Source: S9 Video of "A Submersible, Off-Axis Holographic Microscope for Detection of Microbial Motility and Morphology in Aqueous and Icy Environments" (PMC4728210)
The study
The authors build a field digital holographic microscope and use it to image microorganisms in brine, ice and seawater samples from sea ice near Nuuk, Greenland, without labels, testing whether motility can serve as a sign of life.

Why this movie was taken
It belongs to the laboratory chemotaxis tests. Sea-ice brine (Malene Bay, according to the methods), a natural mixture of prokaryotes and eukaryotes, is in a thin microfluidic chamber with a gradient of the amino acid serine running bottom-to-top. It is not stated which end is high, or whether serine came from a 0.001 M solution or a crystal. Recordings were apparently made at +4°C. Single grey panel, no stain, 405 nm laser; images are reconstructed from holograms, usually at one depth and median-subtracted. Whether this is amplitude or phase is not stated. Fringes and speckle can be optical noise, and fluid drift can carry particles passively. Frame interval and scale are not given.

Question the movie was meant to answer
How do objects in the brine move when serine is unevenly distributed in the chamber?

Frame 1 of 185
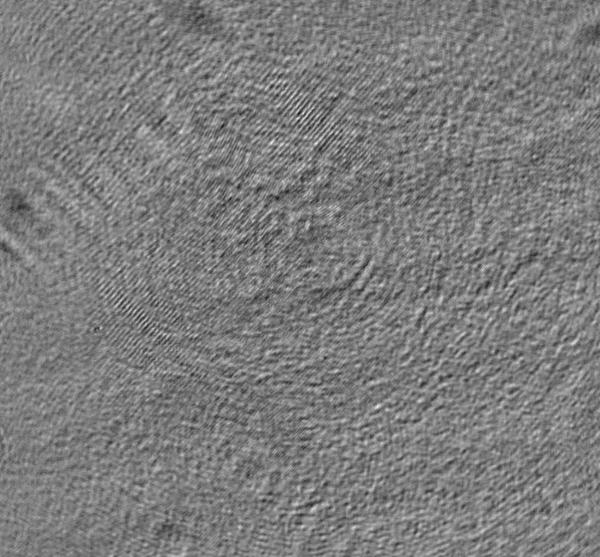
The system is a living sea-ice brine community, a mix of bacteria and single-celled eukaryotes such as algae and other protists that inhabit salty liquid channels in the ice. At about 4°C, cold-adapted members can still drive flagella or cilia, although cold, salty water is viscous and swimming costs energy. Serine is a nutrient and, in well-studied bacteria such as *E. coli*, an attractant: membrane chemoreceptors compare its concentration over time and, through the CheA–CheY relay, suppress turning while conditions improve, so runs up the gradient lengthen. In other work, sea-ice brine from Malene Bay had swimming large cells without treatment, while its small microbes swam mainly after warming or feeding and then showed chemotaxis toward serine, and small seawater and sea-ice microbes swam by running and reversing (PMC11902266). Eukaryotes may steer differently or ignore serine.

The experiment asks whether cells bias their travel along the serine axis. Because the high end is not stated, a shared direction alone could not be called attraction, and fluid drift could produce it too.

At this starting moment, no organism can be identified with confidence. A faint speck left of the chamber's centre could be a cell or particle just off the reconstructed depth. A few diffuse dark patches near the left and upper margins could be out-of-focus material or optical residue, and speckle could hide small bacteria or mimic them. A single frame cannot show swimming; independent, self-directed paths would be the evidence of life.

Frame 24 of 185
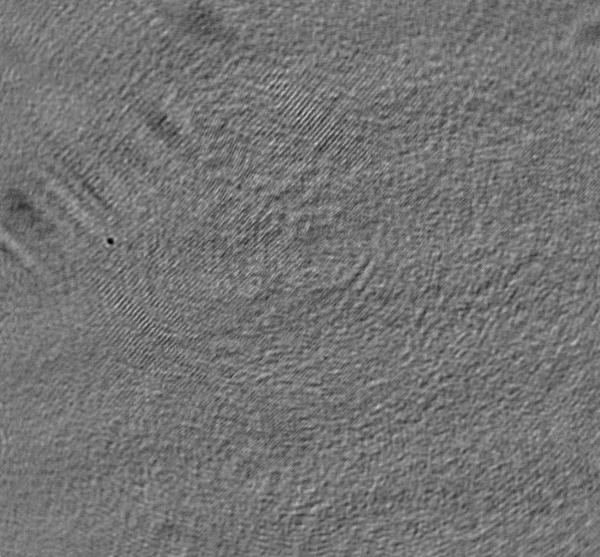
The brine is already flowing, and its current changes direction during this interval, at about frames 14 to 17. A single compact body, probably a microbial cell, is the clearest marker. The faint speck of the first frame sharpens into a dark spot as it probably nears the reconstructed depth. It climbs along the serine axis leaning about 15 degrees to the right, then within a step or two turns to lean left and slows by about a third.

Alone, that kink could pass for a swimming cell changing course. However, fainter bodies, hardly visible against the speckle, bend at about the same time. Two to its lower left switch from rising rightward to rising slightly leftward, and two near the lower right swing from climbing leftward at about 45 degrees to running almost straight left. Separate cells would be unlikely to turn together across the whole chamber, so the fluid probably turned, perhaps after a pressure change as the chamber settled. Flagellar or ciliary thrust is not needed.

The body's uneven pace is partly a recording effect, because some images repeat. No body reverses or tumbles by itself, and a shared drift toward the top cannot show chemotaxis. The diffuse patches stay put, so they are more likely optical residue or fixed material than swimmers.

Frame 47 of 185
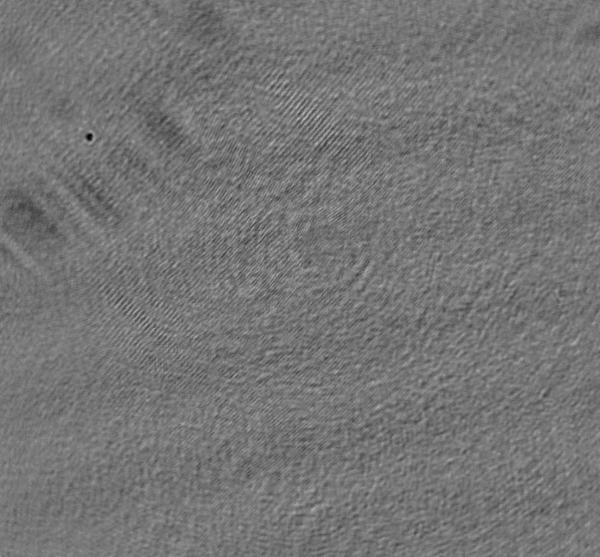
The current carries the tracked body, still only probably a cell, on toward the top along the serine axis, and it speeds up by about 60%. Its path leans slightly left and straightens, with no stop, reversal or abrupt turn.

More thrust from flagella or cilia could do this, but two faint bodies rising beside it quicken in much the same way. Faint bodies crossing the right half of the chamber keep a nearly steady leftward pace and climb more steeply as they go. Passive cells or debris would show this pattern where fluid bends and accelerates toward the top left, so the body's quickening probably reports its place in the flow. A brief dip in its pace comes from a repeated image.

The body is mostly a solid dark spot but briefly shows a pale centre in a few frames. A rolling, uneven cell could do this, though small focus shifts in a drifting particle would look similar.

Faint curved fringes appear briefly at the left edge. They are not a focused body, and probably an optical echo rather than a swimmer. All visible motion so far can be drift, so serine attraction remains untested.

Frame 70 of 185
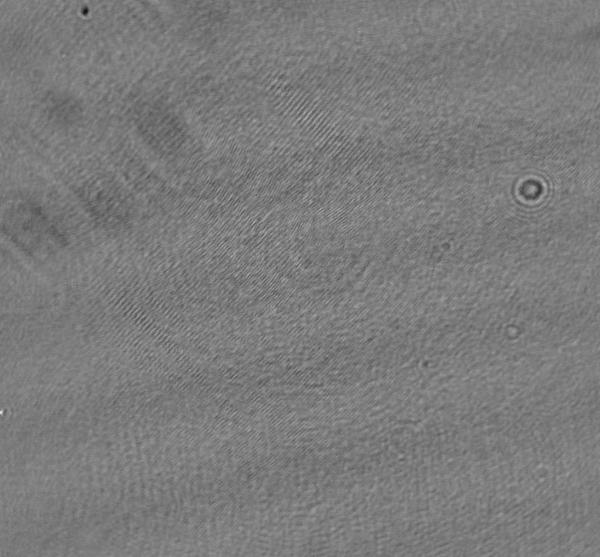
The brine fluid is carrying many bodies together: a large ringed one enters at the right edge, and at least three small faint ones below it cross toward the left with a slight rise, at similar speeds and without turning. Independent swimmers should diverge, so these are probably cells or debris carried passively. The rings suggest an object away from the reconstructed depth, so its apparent size does not show that it is a large protist.

The first body travels straight up the serine axis and nears the top edge, at right angles to the ringed group. It is not swimming across the current by itself, because two fainter bodies to its left climb in parallel at similar speeds. Between the two groups, another faint body climbs at an intermediate angle. The flow therefore probably enters leftward and bends upward near the left side. The shared dips in pace come from repeated images and do not report unsteady thrust or current.

Travel along the serine axis on the left and across it on the right depends on place in the flow, so nothing here shows a serine response.

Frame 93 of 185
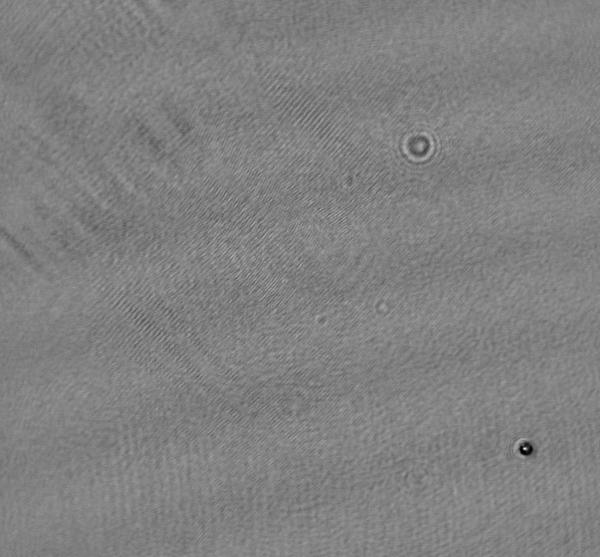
The brine is still flowing, and its current fans out and bends. The ringed body and the small faint ones below it keep moving left at broadly similar, fairly steady rates, without turns or stops, but their upward drift differs: the small one just ahead of the ringed body climbs at about 35 degrees, while another faint body lower in the chamber rises hardly at all. Farther left, the first body has left the top edge, soon followed by the two fainter ones that rose beside it, as expected of passive cells or debris at the end of a curving current.

A compact, highly refracting body, possibly a cell or a mineral grain, then enters from the right near the bottom. It moves left about a third to a half faster than the ringed body and dips slightly. Flagellar thrust could add that difference, but so could faster fluid at another depth, and its smooth path shows no steering.

The upper-left patches fade in place, favouring optical residue. No serine response is evident.

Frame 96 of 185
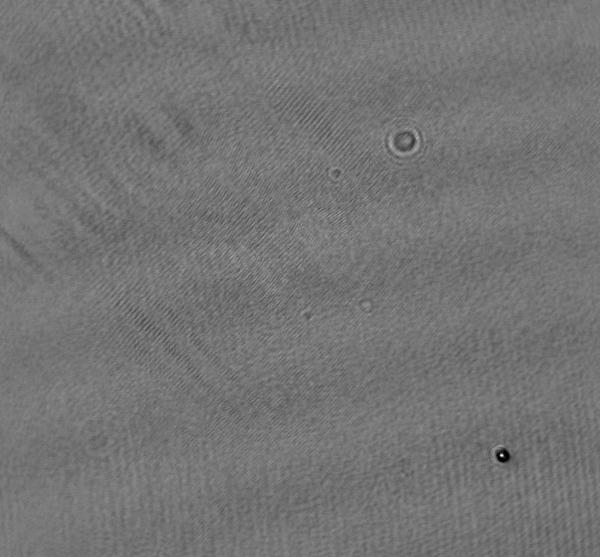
The current keeps carrying most of the visible bodies, and the compact one now stands out more clearly from them. The ringed body and two of the small faint ones move left and up at nearly equal speeds, as cells or debris sharing a flow would, although the small one just ahead of the ringed body climbs at about 35 degrees and the other two at about 20. The third small body is slightly faster and hardly rises. The compact body, with no turn, moves left and downward at roughly one and a half times their speed.

If it is a swimming cell, a steadily beating flagellum or cilia could supply that extra motion. A faster, differently angled layer of fluid at its depth would look the same, and sinking cannot be judged because gravity's direction is not given. A faint ringed body ahead of it and slightly lower moves left about a quarter more slowly and dips much less, so the spreading flow I suggested probably needs depth differences too.

The compact body's bright centre changes shape between frames, perhaps because an uneven body is rolling, which shear alone can cause. Motion mainly across the serine axis shows no chemotaxis.

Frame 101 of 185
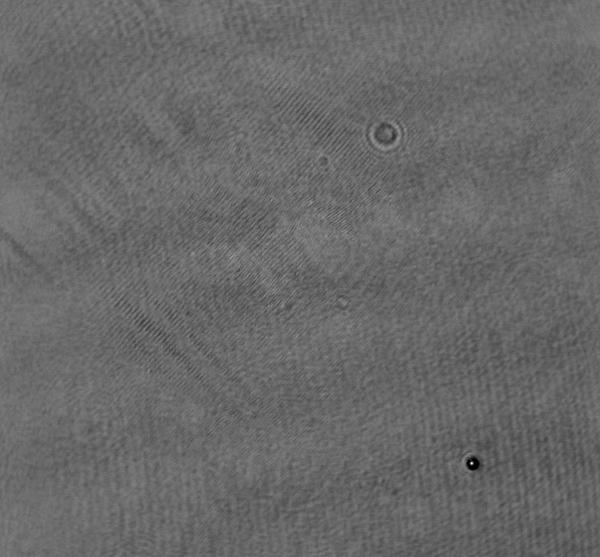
The brine current still seems to be carrying these bodies, and it fans out clearly. The compact body moves left and slightly down, the small pale body below the centre moves almost straight left, the ringed body rises gently, and the small one just left of it climbs at about 40 degrees. The compact body is fastest and the pale one next, while the ringed body and its climbing neighbour are slowest and about equal, at roughly three-fifths of the compact body's speed. Fluid that spreads would turn and slow passive cells or debris in this way, though layers at different depths could add to the differences.

The compact body therefore probably needs less flagellar or ciliary thrust than I allowed, because it fits one end of the trend, and it makes no turn. Its persistent bright centre suggests it focuses light like a rounded, refractile cell, but a mineral grain or droplet might do the same.

With motion varying by place like this, drift can mimic swimming along the serine axis, and no chemotaxis is shown.

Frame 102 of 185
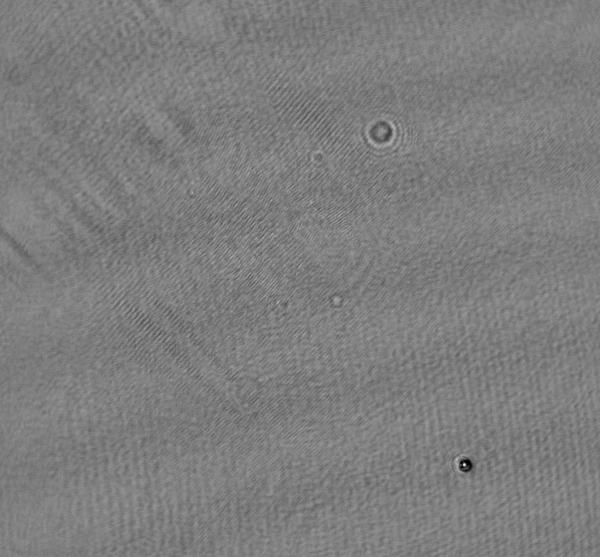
The current still carries the visible bodies along diverging paths, and nothing in this single step needs a swimmer. The compact body again moves left and slightly down, the small pale one almost straight left, the ringed body left and gently up, and its small neighbour up at roughly 45 degrees. None stops or turns, as expected of passive cells or debris in a spreading flow.

The compact body remains fastest, and the ringed body and its neighbour stay about equally slow. One step is too short to add more, and differences in depth could contribute to the spread.

Inside the compact body, the bright centre persists while a paler patch appears beside it. An uneven, refractile cell or grain rolling in shear might do this, but a small focus shift would too. Travel is still mainly across the serine axis, so no chemotaxis is shown.

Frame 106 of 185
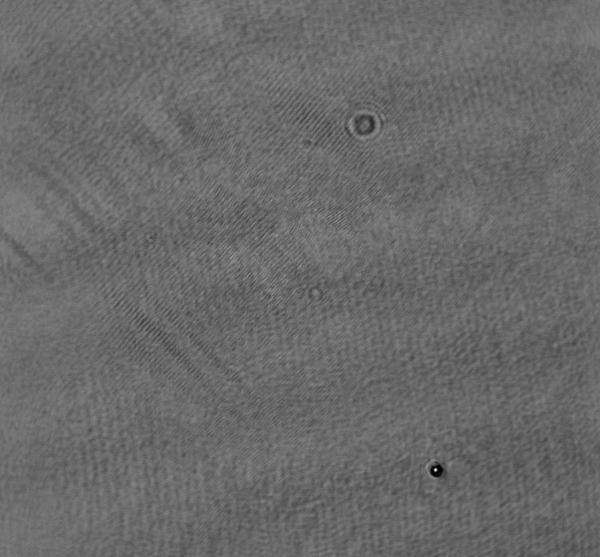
The brine current is probably turning upward as it crosses the chamber, carrying these bodies along a bend rather than each swimming its own course. The compact body still goes left and slightly down. The pale body below the centre and the ringed body rise gently, the ringed body's small neighbour climbs at about 45 degrees, and a faint speck farther left climbs more steeply than it moves sideways. The first body went straight up near that left side, so it fits the same bend.

The pale body now clearly rises, so "almost straight left" no longer describes it. The compact body remains fastest, about one and a half times the ringed body and its neighbour.

The neighbour keeps a dark centre with a pale rim; its apparent changes come from the speckle it crosses, so they report neither rolling nor a change in depth. A steeper climb along the serine axis here follows position in the current, not evident chemotaxis.

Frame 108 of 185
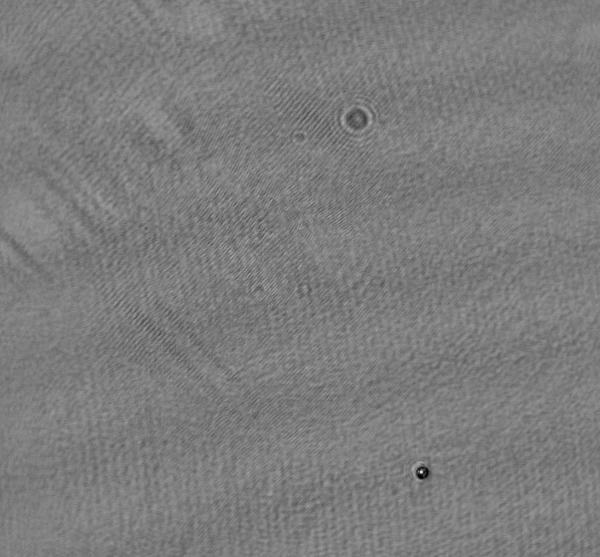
The bending brine current still explains these paths without any swimming. The compact body moves left and slightly down, and the pale body below the centre goes left with a gentle rise. One of the small faint bodies, now to the pale one's left and easier to distinguish, climbs at about 35 degrees, while the speck farther left climbs at about 60. Among these lower bodies, direction steepens with position across the chamber, as passive cells or debris on curving streamlines would show.

Higher up, the ringed body climbs at about 35 degrees and its small neighbour, a little ahead of it, at nearly 50. The neighbour is farther along the bend, so its steeper course fits the same curve.

The neighbour and the ringed body keep the same dark-centred appearance, so neither gives sign of moving through the reconstructed depth. No turn or reversal suggests a serine response.

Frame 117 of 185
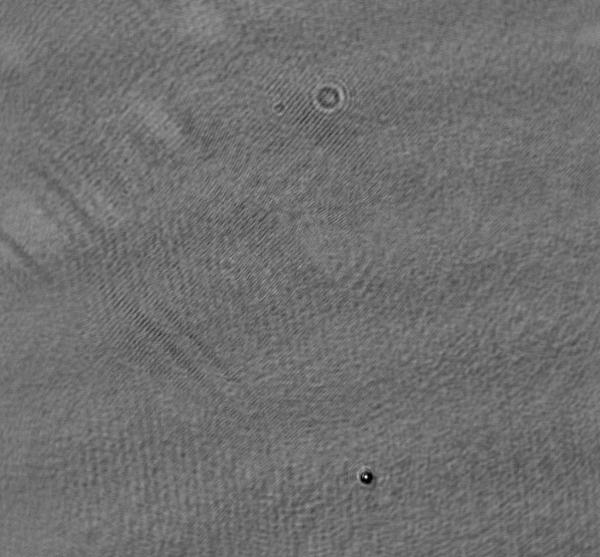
The same bending current is still carrying these bodies. The compact body and the ringed body both seem to cover only about half their usual distance in one stretch past the middle of this interval, but an image repeats there, so neither the flow nor any flagella need have slowed. Otherwise their pace eases only slightly.

The compact body runs left with a shallow dip, about 1.6 times as fast as the ringed body. The ringed body now climbs at nearly 40 degrees as it moves left, as expected if it follows a curving streamline. Its small neighbour, farther along the bend, steepens to about 60 degrees.

The neighbour keeps its dark centre and the pale body its pale one, so the two probably differ in depth or optical density, and neither visibly rolls or changes depth. The compact body's bright centre does vary from frame to frame, which rolling or small focus shifts could cause. No body turns independently along the serine axis.

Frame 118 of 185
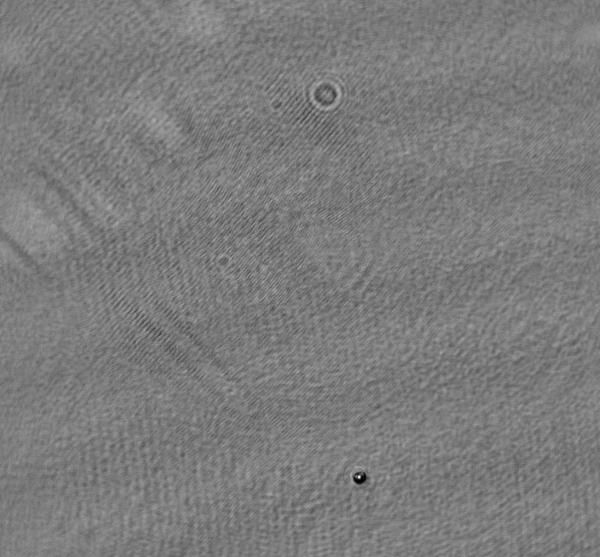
The bending current still accounts for every visible track, and this single step adds little. The compact body moves almost straight left with barely any dip, about one and a half times as far as the ringed body. Its descent may be levelling off as the streamline starts to turn upward, but one step is too short to be sure.

The ringed body again climbs at about 40 degrees while moving left, and its small neighbour climbs at about 60. A small body left of the chamber's centre rises about as much as it moves sideways, and the pale body trailing it rises less. Direction therefore still steepens farther along the bend, as passive cells or debris in a curving flow would show. The small body stands out better here because the speckle behind it is weaker, not because the cell or its depth has changed.

None of the bodies pauses, turns or reverses, so neither self-propulsion nor a serine response is evident.

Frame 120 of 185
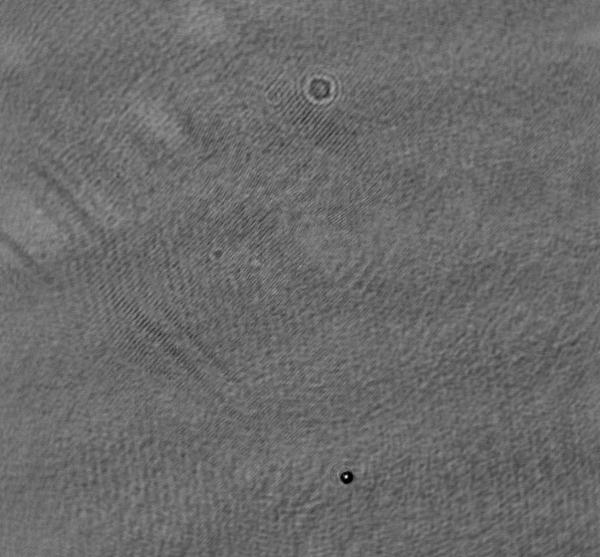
The bending current is probably starting to flatten the compact body's descent. It now runs straight left without dipping, which supports the levelling-off I was unsure of, and no extra flagellar or ciliary thrust is needed to explain it. It remains about one and a half times as fast as the ringed body.

The ringed body now rises about as much as it moves left, while its small neighbour climbs at just over 60 degrees. The small body left of centre rises at only about 45 degrees although it is well to the left of both. Position across the chamber therefore does not set direction alone; height in the chamber, and probably depth, also matter.

The compact body's bright centre shrinks to a neater point. A small depth or focus change could cause this, though rolling is possible. These smooth paths give no sign of steering, so the neighbour's climb cannot be read as chemotaxis.

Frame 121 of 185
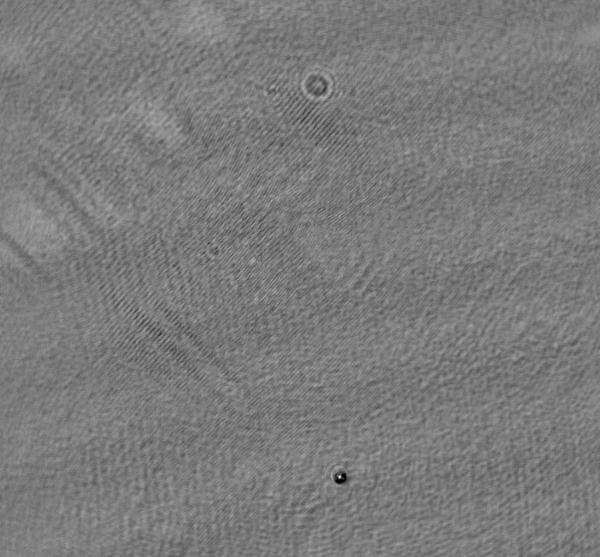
The bending current still accounts for the visible motion, and this single step shows no sign of swimming. The compact body again moves straight left without dipping, so its descent has now stayed flat for several steps, as a passive cell or grain would do on a levelling streamline. The ringed body and the small body left of centre both head left and up at about 45 degrees, although they are well apart. A shared flow explains that more simply than two cells steering alike.

The compact body still travels about one and a half times as far as the ringed body, so its advantage holds steady.

Its bright centre becomes uneven again, with a paler patch to one side. An irregular body rolling in shear could do this, but a small focus change is possible. Nothing turns along the serine axis, so chemotaxis remains unsupported.

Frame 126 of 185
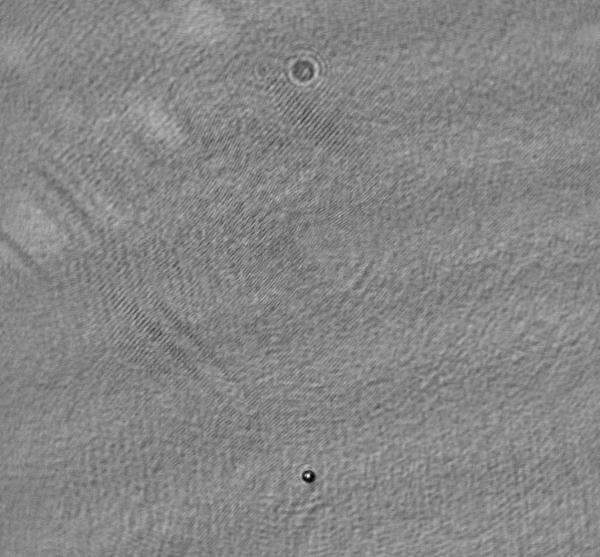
The bending current keeps carrying these bodies at a steady pace, with no sign of swimming. The compact body runs almost straight left, neither dipping nor clearly rising, so its streamline has levelled but hardly turned upward. It again covers about 1.4 times the ringed body's distance.

The ringed body moves left and up at about 50 degrees, and the small body left of centre does much the same, again favouring shared flow over two cells steering alike. The ringed body's small neighbour, farther along the bend, climbs at nearly 70 degrees.

The small body left of centre seems to flicker and almost vanish, but only because it crosses strong speckle; it keeps a steady dark centre and course throughout, so it gives no sign of crossing the reconstructed depth. No body turns along the serine axis, so chemotaxis remains unsupported.

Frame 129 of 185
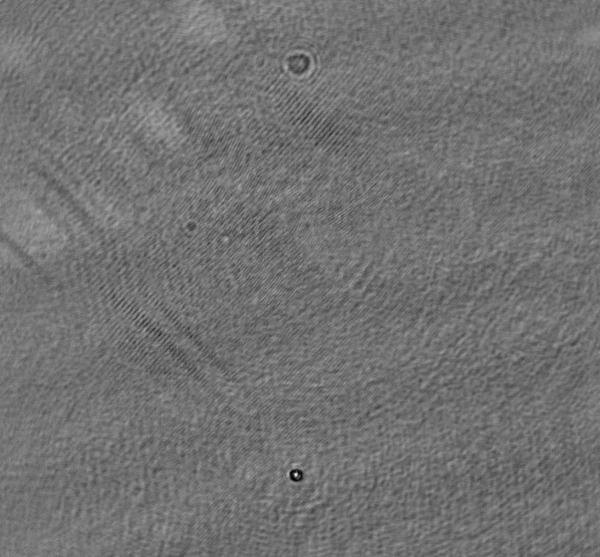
The brine current still carries these bodies, and their pace is steady. The compact body and the ringed body both seem to move less after the first step only because an image is shown twice, so no pulse in the flow or pause of flagella or cilia is needed.

The compact body runs left and rises by about 5 degrees, perhaps the first hint of its streamline turning upward. It still covers roughly one and a half times the ringed body's distance. The ringed body now climbs somewhat more than it moves left, while its small neighbour rises at about 75 degrees, as on a bending current.

The small body left of centre is again clear of the speckle as a dark spot, climbing at about 50 degrees, with the pale body trailing it at just over 40. No body steers independently along the serine axis.

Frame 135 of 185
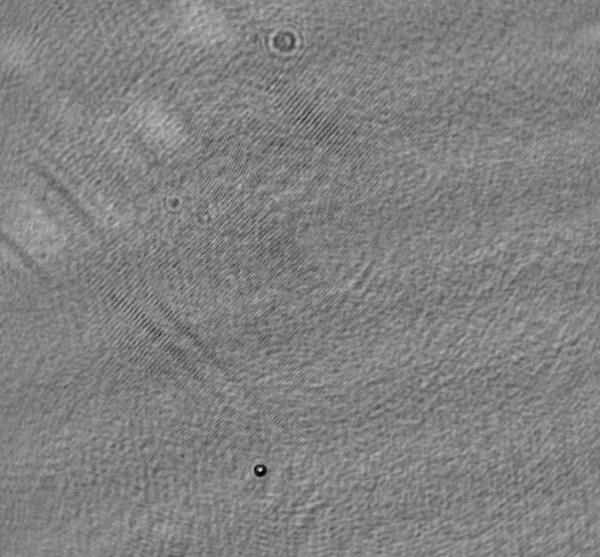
The bending current now turns the compact body's path upward, confirming the rise I was unsure of. It runs left while gaining a little height, nearing 10 degrees by the end, so it has gone from dipping to level to gently rising without a sharp turn. A passive cell or grain on a curving streamline would do this, with no flagellar or ciliary steering needed.

The ringed body and the small body left of centre again move almost in parallel though far apart, now rising at about 55 to 60 degrees. The pale body trailing the small one climbs less steeply, at about 45 degrees. This shared steepening along the serine axis fits the flow better than several cells turning toward serine together. The compact body's lead is nearer 1.4 times the ringed body's distance.

The small body keeps its dark centre and the trailing one its pale centre, so they probably lie at different depths or differ optically. The compact body's centre varies more, as rolling or small focus shifts could make it. Chemotaxis remains unsupported.

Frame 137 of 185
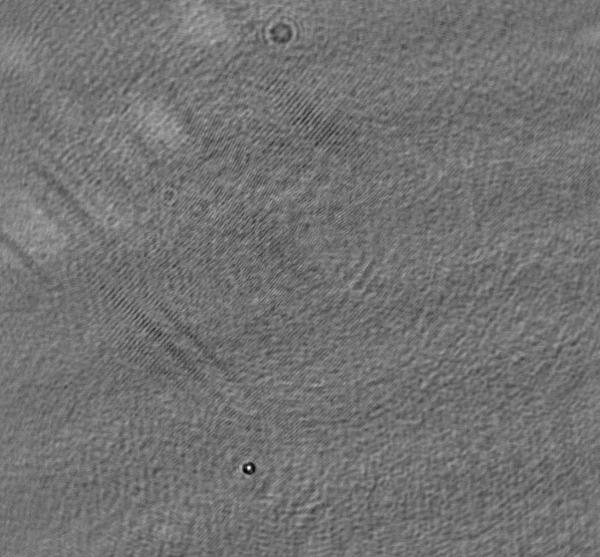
The bending current keeps carrying these bodies, and the two higher ones now turn further toward the serine axis. The ringed body, nearing the top edge, rises at about 65 degrees, and the small body left of centre at about 60, in nearly equal shifts although they are far apart. Cells steering toward serine separately would be unlikely to match so closely, so shared flow remains the better explanation.

The compact body still runs mostly left with a rise of about 10 degrees. Its lead over the ringed body looks a little smaller over this short stretch, which is too brief to read as weakening thrust.

The compact body's centre dims and brightens again, probably from small focus or depth changes, although rolling is possible. No body stops, reverses or steers independently, so neither swimming nor chemotaxis is shown.

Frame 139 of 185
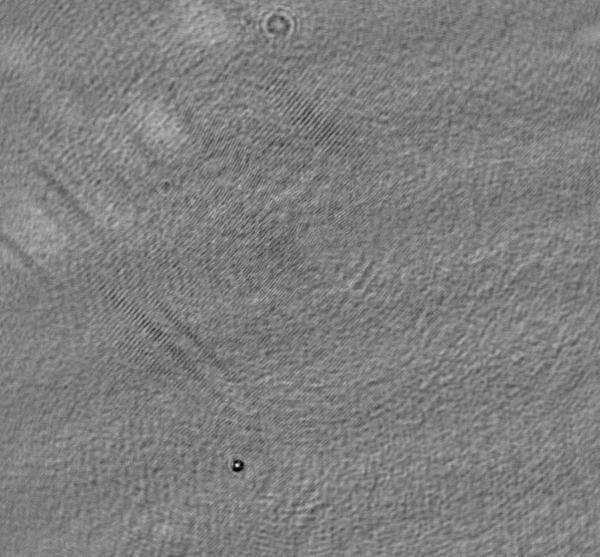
The bending brine current still accounts for all the visible tracks, and the higher bodies now travel ever more nearly along the serine axis. The ringed body rises at about 70 degrees and the small body left of centre at just over 60, continuing the gradual steepening expected of passive cells or debris on curving streamlines. The small body moves slightly farther than the ringed one. Differences in flow with position or depth could explain this without flagellar thrust.

The compact body runs left and rises by just over 10 degrees. Its lead over the ringed body is still about 1.4 times.

The small body and the ringed body keep their dark-centred appearance, so neither shows a change in depth. With no independent turn or reversal, the shared upward course is not evidence of chemotaxis.

